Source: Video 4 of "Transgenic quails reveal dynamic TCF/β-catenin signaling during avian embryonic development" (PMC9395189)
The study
The authors made two transgenic quail lines that report TCF/β-catenin transcriptional activity (the output of canonical Wnt signalling, though it can also be triggered without Wnt ligand). They used them to follow this activity in embryos, in fixed tissue and live.

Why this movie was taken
It is part of the live-imaging section and follows the region of the growing hind limb bud in an E2 embryo of the 16xTF-VNP line. In this line, 16 TCF/LEF binding sites drive a nuclear, destabilised, fast-maturing Venus (half-life about 1.8 h), shown in green. Single panel, wide-field time-lapse (Leica Thunder), one image every 10 min for 9 h, stitched and drift-corrected. The printed clock runs from 0 to 51 seconds, which does not fit 9 h; it probably counts time points. Scale bar 300 µm. According to the caption, ectoderm of the limb region, neural crest and somitic cells are in view; the frames carry no structure labels.

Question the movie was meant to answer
Where are reporter-positive cells in the hind limb region, and does their position or distribution change over time?

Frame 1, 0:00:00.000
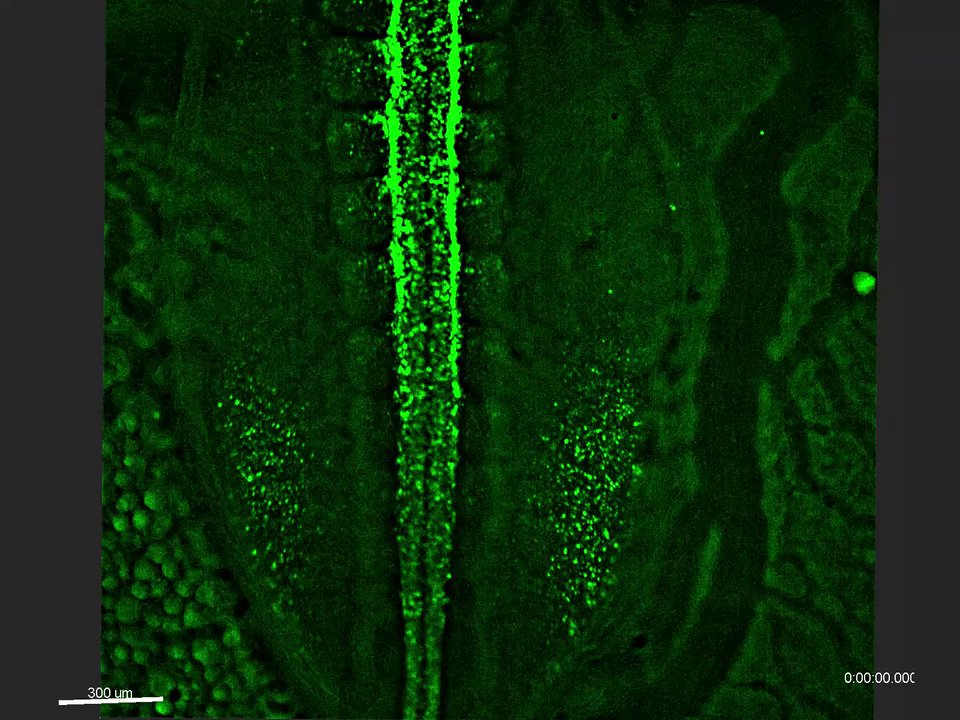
The posterior trunk of this E2 quail embryo is building its neural tube, somites and hind limb fields. When β-catenin escapes degradation, usually because of Wnt ligand, it enters nuclei and joins TCF/LEF on target promoters. Here the same complex drives nuclear Venus, and because Venus decays with a half-life of about 1.8 h, brightness reflects activity over the last few hours. The movie asks which limb-region cells have this activity and whether their distribution changes.

The neural tube has the strongest output, with scattered positive nuclei between two intense, nearly continuous margins. These are probably its dorsal edges, where Wnt1 and Wnt3a are typically expressed and neural crest arises. The margins weaken and break up beyond the last somites, consistent with less mature neural tissue tailward. Beside the tube, a few positive cells lie at the medial somite edges; they could be dorsomedial somite cells or emigrating crest.

Alongside the unsegmented trunk, two separate lateral fields of speckled nuclei already mark the prospective hind limbs, probably in the ectoderm as the caption suggests, although a wide-field view cannot establish depth. Activity there is a mosaic of bright and dim cells, and the tissue between each field and the midline is almost silent. The limb pattern therefore precedes any obvious bud.

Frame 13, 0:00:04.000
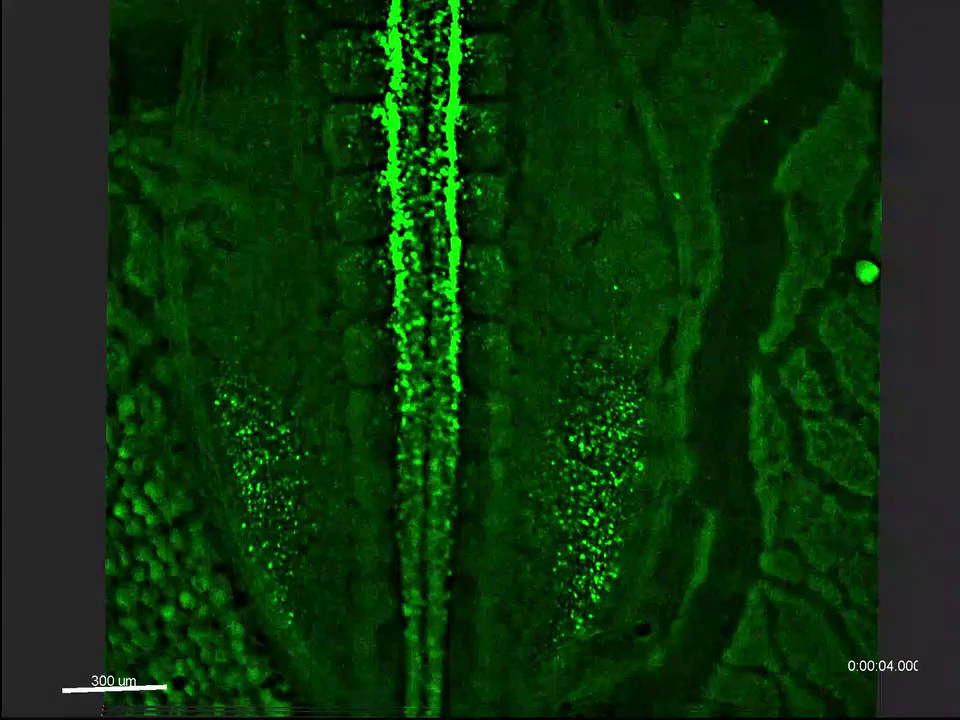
The limb fields hold their mosaic pattern over this short interval, about 40 min if the clock counts time points, but the flank is already carrying them sideways. Nuclei on both sides shift about 14 µm away from the midline, while the somites keep their distance from the neural tube. This is probably spreading of the flank tissue rather than wandering of single cells, because neighbours move together. The tailward ends look slightly more populated, a small change that cells crossing the detection threshold could produce. Because Venus turns over with a half-life of only 1.8 h, a steady field suggests that β-catenin/TCF transcription is being sustained.

The paraxial mesoderm appears to be segmenting: the block behind the last clear somite is now better outlined, probably as a cleft completes, though focus could contribute. The neural tube keeps its bright margins and weaker tailward signal, with no clear stream of positive cells leaving it. Lateral to one limb field, the weakly fluorescent tissue reshapes without switching on speckled nuclear signal, so its remodelling is not accompanied by detectable reporter activation.

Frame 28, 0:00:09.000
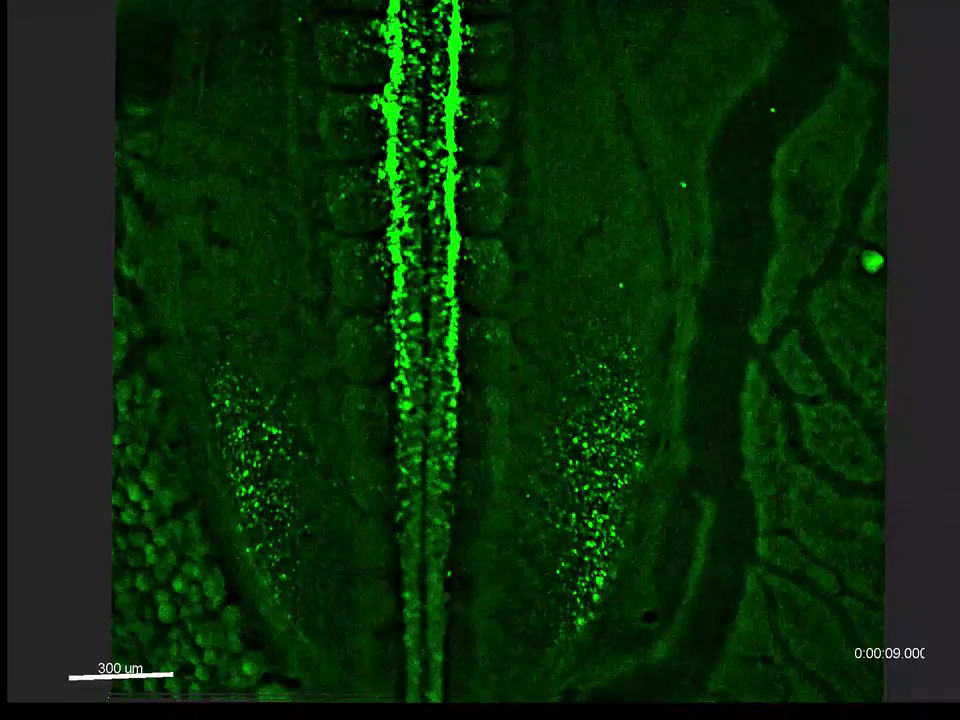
The flank keeps carrying both limb fields away from the midline. Positive nuclei move laterally by about 17 µm on each side in about 50 min (if the clock counts time points), while the somites stay close to the neural tube, so the near-silent tissue between somites and limb field is widening. The matched movement on both sides fits tissue spreading as a sheet, and no cells stream toward the midline. One field stays densely populated to its tailward end, whereas the other dims at its tip. Individual nuclei change brightness while they travel, as expected if cells vary their output inside a sustained signalling region.

Beside the embryo, tissue that is probably extraembryonic vascular plexus keeps remodelling. The dark branching channels, likely vessel lumens, stand out more clearly, and the weakly fluorescent islands between them become smoother and better separated. This fits a capillary mesh being pruned, although blood flow is not resolved and focus could sharpen the edges. No speckled nuclear reporter appears there.

The neural tube margins and medial somite cells show no clear redistribution, and no additional somite is convincingly complete.

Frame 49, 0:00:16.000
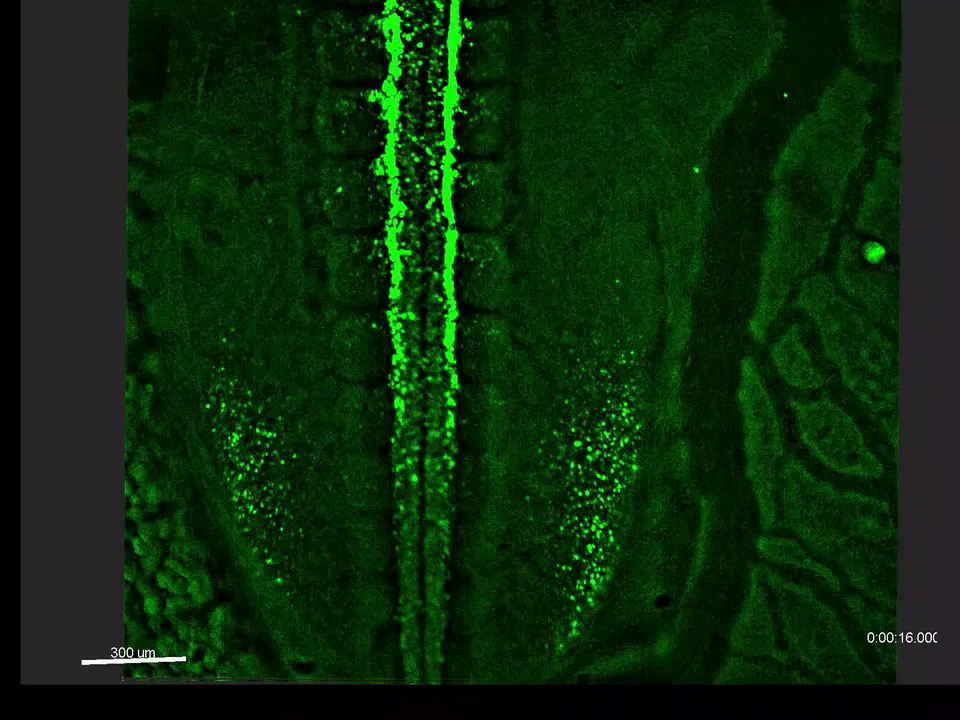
Limb cells continue to transcribe the reporter while the flank carries them outward. About 70 min (if the clock counts time points) is well over half a Venus half-life, so cells that had stopped transcribing should have lost about a third of their signal, yet both mosaics remain populated. Medial nuclei shift another 12 µm or so away from the midline, but nuclei along the denser field's lateral border barely move. That field is therefore starting to pack against its border. It also gains a short trail of positive nuclei at its tailward tip, while the other field ends at a few bright nuclei.

In the neural tube, the step from strong to weak output stays at about the same somite level, so high activity is not visibly spreading tailward. Between the margins, however, nuclei are becoming dimmer, so these cells are losing output or moving out of focus. One isolated nucleus over a somite, well lateral to the tube, brightens and stays bright, probably a somitic or crest cell raising its output.

The extraembryonic islands become still better outlined, again without speckled reporter.

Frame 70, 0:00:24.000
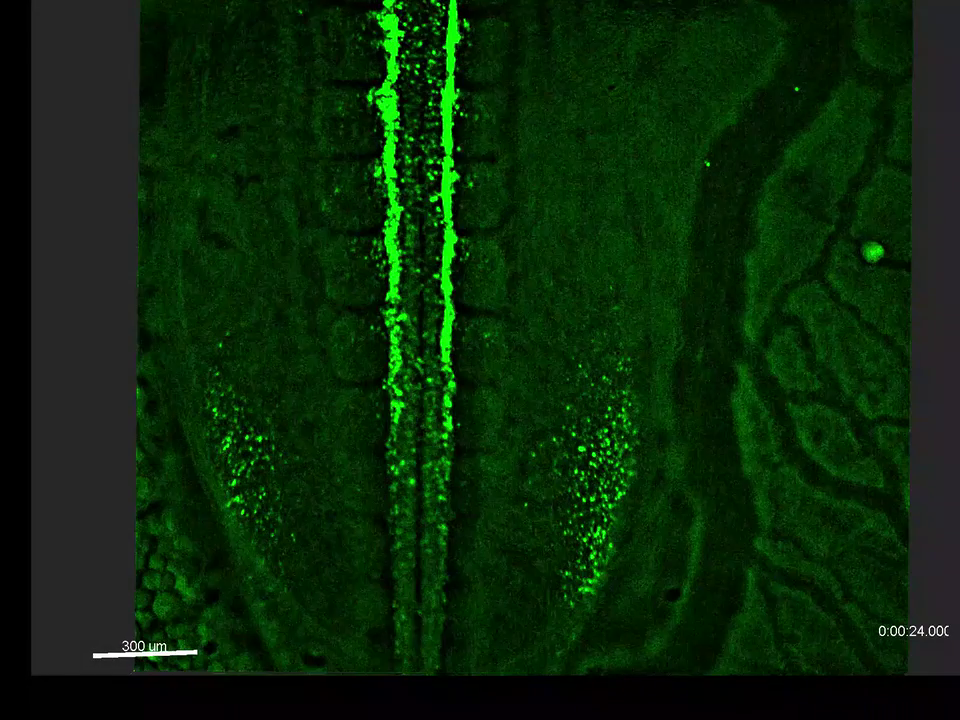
Limb cells keep β-catenin/TCF output while the flank moves them another 23 µm or so away from the midline, about 80 min if the clock counts time points. Their outermost neighbours do not gain the same distance, so both fields narrow from the medial side. The fields also lose detectable nuclei, mostly in the last 40 min, and the denser one loses the trail it had gained at its tailward tip. Venus decay alone would leave about 60% of the signal over the whole interval, so the lateral tissue is probably also curving out of focus, though nuclei near threshold could simply fade. No cells stream toward the midline.

The isolated nucleus over the somite fades too, so its high output was transient or it moved in depth.

In the neural tube, the margins stay strong to about the same somite level, while nuclei between them become clearly sparser and dimmer, leaving activity more confined to the presumed dorsal edges. Positive nuclei in the neighbouring somites also become fewer. The last somites are slightly better outlined, but no new one clearly separates.

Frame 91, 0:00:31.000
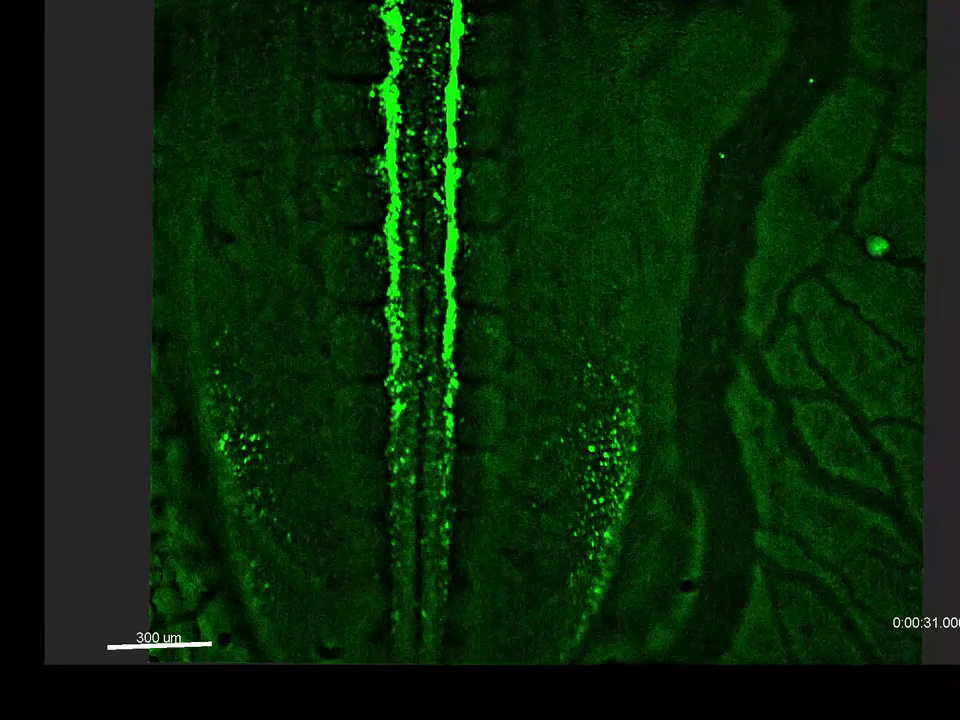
The flank tissue is probably folding ventrally as the body wall and early limb bulge take shape, carrying reporter-positive cells with it. Nuclei on both sides travel another 20–30 µm away from the midline, but the fields' outer limits stay almost where they were, so cells move up to a nearly fixed edge. Beside the sparser field, the embryo's edge becomes a sharper band flanked by a wider dark groove, and nuclei that lay inside it now abut it. The denser field has a smooth lateral border, and its tailward end now continues as a hazy band along that border. The tip cells are therefore probably still active but out of focus.

The sparser field changes little at first, then loses many nuclei within about the last 20 min (if the clock counts time points), leaving a bright cluster near its middle. Venus decay alone would remove only about 12% in that time, and neighbouring extraembryonic cells blur too, so these cells probably moved out of focus rather than switched off.

The neural tube keeps strong margins, and the sparse nuclei between them hold steady. Behind the last clear somite, a faint cleft may be appearing on one side.

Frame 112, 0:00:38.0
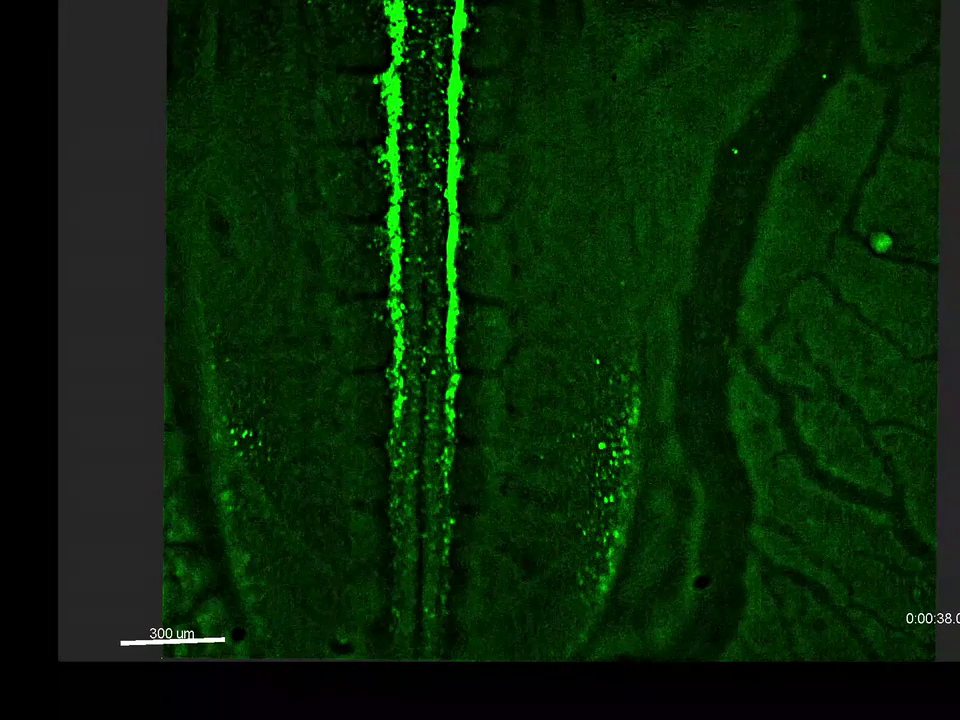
The limb fields are becoming narrower bands because the flank keeps moving their cells into the lateral fold. Over about 70 min (if the clock counts time points), nuclei travel another 25 µm or so away from the midline while the bands' outer limits hardly move. The medial limit advances by about as much as the cells do, so narrowing needs no wave of silencing from the medial side. Surviving nuclei in the denser field do dim by roughly a third, close to the 64% that Venus decay alone would leave, so reduced transcription or defocus is likely as well.

The sparser field shrinks to a small cluster. Hazy spots along the adjoining edge look like positive cells out of focus, supporting folding rather than wholesale shutdown there. In mouse limbs, ridge precursors begin as a broad ectodermal territory and become confined to the distal tip (PMC4148220). Gathering of these cells at the edge might be an early step of that kind, but no ridge is visible.

Positive nuclei in the older somites drop to about half. The neural margins keep their strong domain at the same somite level. The possible new somite cleft is only slightly clearer.

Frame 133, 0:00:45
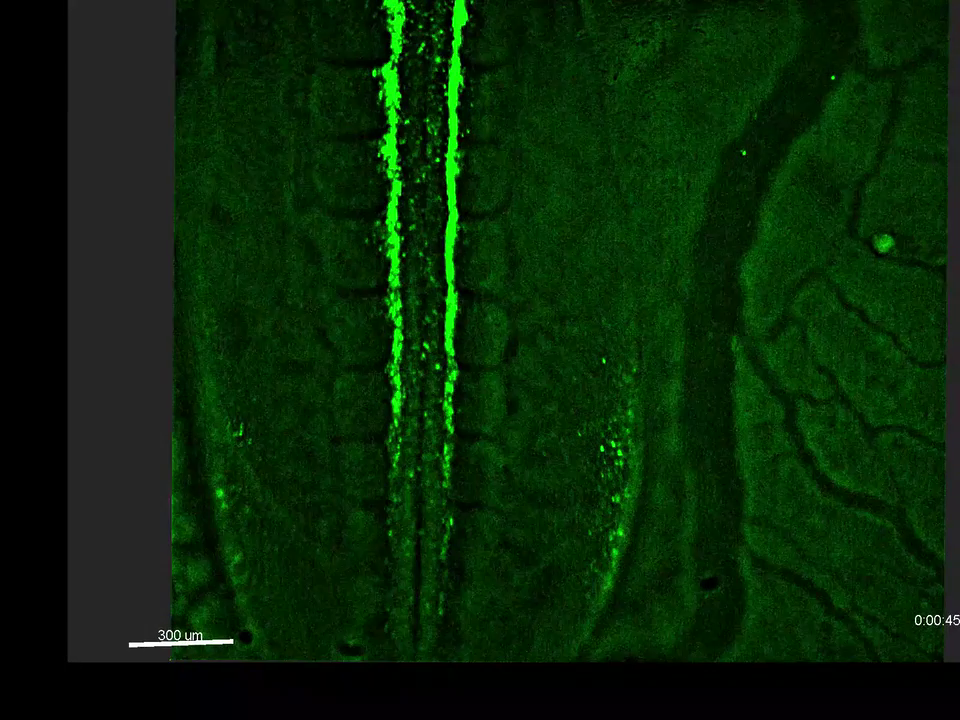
Segmentation has advanced tailward: the paraxial mesoderm now shows paired clefts where boundaries were faint or one-sided before. One clear cleft lies behind the last well-outlined somite, with a fainter one beyond it, mainly on one side. The cleft suspected earlier was therefore probably real. Chick somites at comparable trunk levels form about every 90 min (PMC11025740), so over about 70 min (if the clock counts time points) some of this gain may be existing clefts deepening or coming into focus.

Neural margin output stays strong up to the same somite level, while the few nuclei between the margins become sparser still. The boundary of high β-catenin/TCF output therefore does not follow the new clefts over this interval.

The limb cells keep moving into the flank's edge, by about 20 µm. The denser field thins, keeping a bright central cluster and hazier nuclei on the tailward edge, and the sparser field is nearly gone except for a few nuclei and edge spots. Continued folding probably explains much of this, with falling transcription possible.

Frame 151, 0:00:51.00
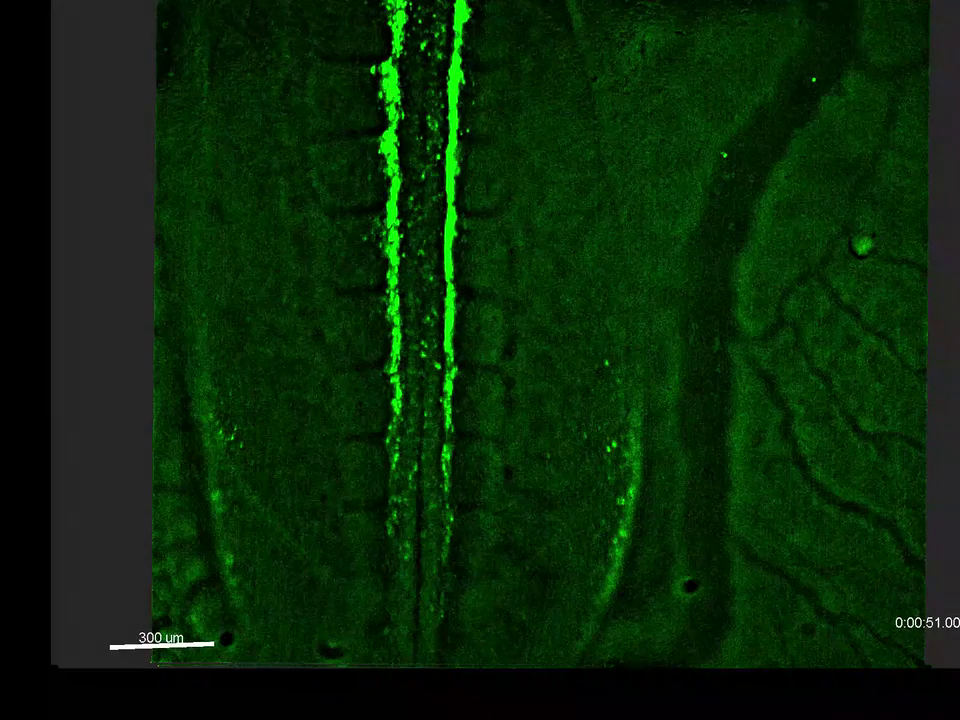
The flank's limb cells now hold most of their β-catenin/TCF output at the lateral edge. In the denser field, remaining nuclei still move outward by about 15 µm, and the border they approach becomes a hazy, nearly continuous band. Edge cells are probably still active but overlapping and out of focus as the flank curves. Over about 60 min (if the clock counts time points), Venus decay alone would leave roughly 68%, and the nuclei still followed dim by about that much, so falling transcription may contribute. A small medial cluster and one isolated headward nucleus stay crisp. The sparser field keeps its small cluster, but its brightest edge spot softens and dims.

The neural margins stay strong and the recent somite clefts persist, with no convincing new one.

Across the movie, limb cells are displaced laterally by about 150 µm on both sides while the lateral edge gains much less, turning broad mosaics into narrow bands. Several nuclei can be followed throughout and remain positive over about 8.5 h, more than four Venus half-lives, so those cells must have kept transcribing. Folding and focus probably explain most of the narrowing; an apical ridge cannot be shown in this view.

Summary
In this E2 quail trunk, nuclear β-catenin joins TCF/LEF to drive short-lived Venus, so brightness reports transcription over the last few hours. At clock 0, output was strongest along the neural tube margins, probably its dorsal edges. It also marked scattered cells between them, some somite cells and two lateral limb fields. If the clock counts time points, the frames span about 8.5 h.

The flank carried both limb fields away from the midline throughout, by about 150 µm per side, while the somites kept their distance from the neural tube. The fields' outer limits moved much less, hardly at all on the denser side. Cells therefore packed against the edge: the fields narrowed from the medial side, lost many sharp nuclei from about clock 20 (3.3 h), and by clock 51 the denser one was mainly a hazy lateral band. Body-wall folding probably drove this, with focus and some falling transcription contributing. Several nuclei stayed positive from start to end.

Neural output became more confined to the margins as nuclei between them faded, mostly by clock 24 (4 h). Positive nuclei in the older somites fell to about a third, most steeply between clocks 31 and 38. Somite clefts sharpened tailward, most clearly by clock 45 (7.5 h). Extraembryonic tissue, probably vascular plexus, remodelled without speckled nuclear reporter.

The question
The movie answers this largely. Reporter-positive limb cells lie in two separate lateral fields beside the largely unsegmented trunk, with near-silent tissue toward the midline (clocks 0 and 9). Their position does change: nuclei followed individually move outward at roughly 17 µm per hour, in step with their neighbours and similarly on both sides. The medial limit of each field moves out by about as much as the cells do, so lateral displacement into a nearly fixed edge accounts for most of the narrowing. No stream of cells toward the midline is visible.

The movie does not establish what drives the movement, or how much of the late loss of nuclei is falling transcription rather than tissue curving out of the wide-field focus. Nor does it confirm that the cells are ectodermal or that the final bands are apical ridge. In the authors' E3 reconstruction of the same line (Video 2), the limb signal is brightest along the labelled apical ridges, so the bands may be on the way to that pattern.

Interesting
1. Neural cells between the bright margins lose reporter, leaving sparse nuclei by clock 51, and somite cells beside them lose it too. Output may be refining to dorsal cells, or the closing tube may move other cells out of focus. Confidence is high for the loss and low for its cause. Confocal or light-sheet stacks with a constitutive nuclear marker and Venus transcript staining would separate these.

2. The strong neural domain ends about half to one somite past the last sharp cleft at clock 0 and moves tailward by at most about one somite, whereas two further pairs of clefts sharpen and a third begins. Segmentation may therefore advance independently of strong neural output. At the chick pace of about 90 min (PMC11025740), five or six somites would be expected, so segmentation here may be slowed or some clefts may be unseen. Confidence is low to moderate, since focus affects cleft visibility. Tracking both fronts in 3D, with somitogenesis perturbed, would test this.

3. Limb cells remain reporter-positive while the flank transports them to its edge. In mouse, ectodermal β-catenin is needed to induce the ridge, and ridge precursors start broad and become confined distally (PMC4148220). Transport of already active cells could help such a broad field become a narrow band, without requiring medial cells to switch off. Confidence is high for the displacement and low for the link to the ridge. 3D tracking with a constitutive nuclear marker, followed by Fgf8 staining of the same cells, would test this.

